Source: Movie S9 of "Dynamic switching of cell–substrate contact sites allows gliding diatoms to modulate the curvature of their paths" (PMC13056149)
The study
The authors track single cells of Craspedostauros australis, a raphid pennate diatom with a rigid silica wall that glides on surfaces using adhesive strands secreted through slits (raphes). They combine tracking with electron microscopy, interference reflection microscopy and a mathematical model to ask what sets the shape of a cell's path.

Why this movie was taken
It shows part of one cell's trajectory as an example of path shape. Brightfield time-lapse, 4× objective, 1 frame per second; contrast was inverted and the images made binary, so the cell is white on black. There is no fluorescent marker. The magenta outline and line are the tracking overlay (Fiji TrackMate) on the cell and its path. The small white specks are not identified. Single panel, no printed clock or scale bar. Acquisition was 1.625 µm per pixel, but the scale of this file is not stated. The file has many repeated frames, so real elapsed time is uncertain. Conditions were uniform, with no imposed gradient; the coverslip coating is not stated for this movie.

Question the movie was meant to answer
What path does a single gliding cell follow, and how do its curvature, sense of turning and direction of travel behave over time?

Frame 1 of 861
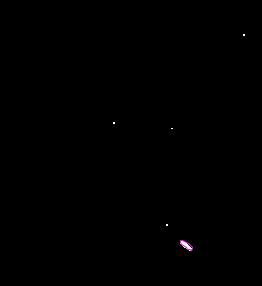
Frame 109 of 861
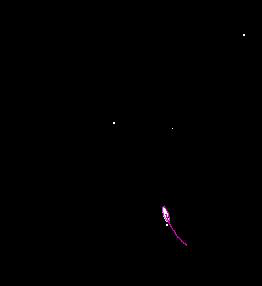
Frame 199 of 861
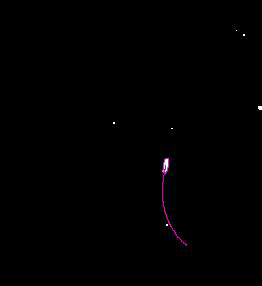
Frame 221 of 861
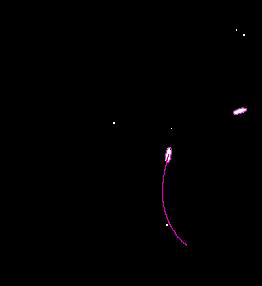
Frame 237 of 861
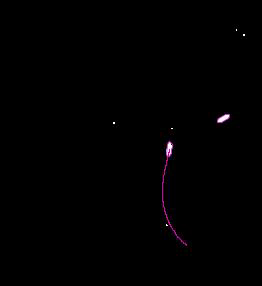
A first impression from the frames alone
Turning sense flips from clockwise to counterclockwise while the same pole leads. Frames: the path bends clockwise, straightens, then bends strongly counterclockwise with no reversal in between. Handedness is therefore not fixed by the leading pole or by an unchanging raphe curve. Inference, as one unifying guess: with a raphe of two-fold rotational symmetry, front-half contact would turn the cell one way, rear-half contact the other way (a branch travelled backward), and balanced two-half contact would run straight. That would link the clockwise arc, the straight run and the counterclockwise turn as three contact states of one rigid shape. The same model covers the preserved rotation at reversal if the new front half grips. The lack of a clear rear pivot in the first arc counts somewhat against it. A roll that brings a different raphe into contact is an alternative.

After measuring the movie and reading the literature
Gliding diatom flips turning sense without reversing
A single gliding diatom curved clockwise, nearly straightened, then curved counterclockwise with the same end leading, as the authors themselves say of this movie; the guess that it changed from rear-half to front-half grip was not supported by its movement, although no contact image exists for this cell.

No image in this movie shows which part of the cell touched the glass, so the mechanism cannot be tested directly; what follows rests on movement.

A gliding diatom has a rigid wall, so a change in turning sense must come from which part of its raphe pulls, or from the cell being turned over or pushed. The change is real in the one cell followed. I segmented it anew and kept track of one pole. It turned 62 degrees clockwise over frames 1-199, ran almost straight to frame 253, then turned 94 degrees counterclockwise over frames 271-443, more tightly. The same pole led until the reversal near frame 659. The sense changed near frame 195, well before the visible kink.

The first reader's mechanism needs a raphe whose two halves steer in opposite senses. The paper's micrographs show something close to mirror symmetry instead. With one pole leading, matching front and rear segments should then steer the same way; that is geometry, not a measurement on this cell. The movement also disagrees. The clockwise arc turned about the cell's centre in six of six estimates, the counterclockwise turn about a point toward the leading end. With a constant axis error, both arcs turn about the front half. The cell is only 14 by 5 px, and slip persists in a later, gentler arc, so rear grip is disfavoured rather than excluded. In Movie S2 one cell flipped twice under one leading pole, and the last two arcs, opposite in sense, both turned about the leading side.

Some evidence points the other way. In Movie S6 a different cell turned clockwise with its trailing half in contact, in 98 of 99 single-contact frames, as the reader's scheme would have it. In Movie S7 contact on either pole went with clockwise rotation, but whether that pole led was unclear.

A neighbour and a speck are close at the kink but were far away when the sense changed. No sideways step or change of width suggests a roll, though a roll in place cannot be excluded.

The source paper already reports the finding. Its legend calls this path a rare sigmoid changing from clockwise to counterclockwise, and the Discussion says such paths likely result from shifting between raphe segments of opposing curvature. I put that explanation at about 0.6. What remains is a set of slip and pivot numbers for one cell, of low further interest.

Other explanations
1) First reader's model (two-fold symmetric raphe; rear grip = CW, front grip = CCW), about 0.1. Against: the plotted raphes in Fig. 3B and S5C are close to mirror symmetric, both ends hooked to one side, 'similar curvature patterns in both halves'; homologous front and rear segments then steer the same way for a given leading pole (geometry, inference). The CW pivot is central in 6 of 6 estimators, not rear; a rear pivot of -5 px would need about +4 deg axis bias, while the straight run gives -2.5 to -11 deg. S2 has front-side pivots in both senses. For: S6 trailing-half contact went with CW rotation in 98 of 99 single-contact frames (-415 deg; different cell, tracker jumped after about frame 230). S7: contact on opposite poles at different times both went with CW rotation, which neither confirms nor excludes the model because leading or trailing was not secure. After the S9 reversal the rotation stays CCW, as a two-fold symmetric raphe could allow, but the pivot stays on the old leading pole in 6 of 6 PCA values; the min-rectangle values are mixed.
2) Roll onto the other valve, about 0.15. Against: largest lateral step 0.19 px at frames 180-215; width 5.2-5.8 px without trend. A roll in place is not excluded.
3) Speck or neighbour contact: about 0.1 for sharpening the kink, 0.03 for the sign flip. For: the cell covers a speck at (172,128) during the kink; neighbour centre 26 px away at frame 289; S2's flip also lies near specks. Against: at the sign change the speck was about 40 px and the neighbour about 108 px away.
4) Tracking artefact, under 0.01.

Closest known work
PMC13056149 (source, opened): same movie, same observation, segment shift given as likely cause. Left over: only the signed slip and pivot numbers for this cell.
PMC11962607 (opened at keyword passages): raphe shape reflected in paths of five species; Nitzschia makes CW or CCW loops; pivots occur about the trailing end. Differs: other species; no within-run flip assigned to contact in the passages read.
PMC11420354 (opened at keyword passages): mentions 'even sometimes sigmoidal' diatom trajectories; myosins in C. australis. Differs: no turning-sense analysis in the passages read.

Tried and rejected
Minimum-area-rectangle axis: noisy on 14 x 5 px cells, pivots unstable in straight stretches (-22 to over 1000 px). Automated IRM contact classification: 0 S7 frames passed; the S6 tracker jumped to another cell after about frame 230; the first S7 outline was also unstable. Outline width as a sign of roll: no trend. A 1 px speck at (172,120) appearing on the path after passage lies on the overlay line and was not interpreted. Not run: fit of a measured raphe with switching contact (no raphe is visible in this movie).

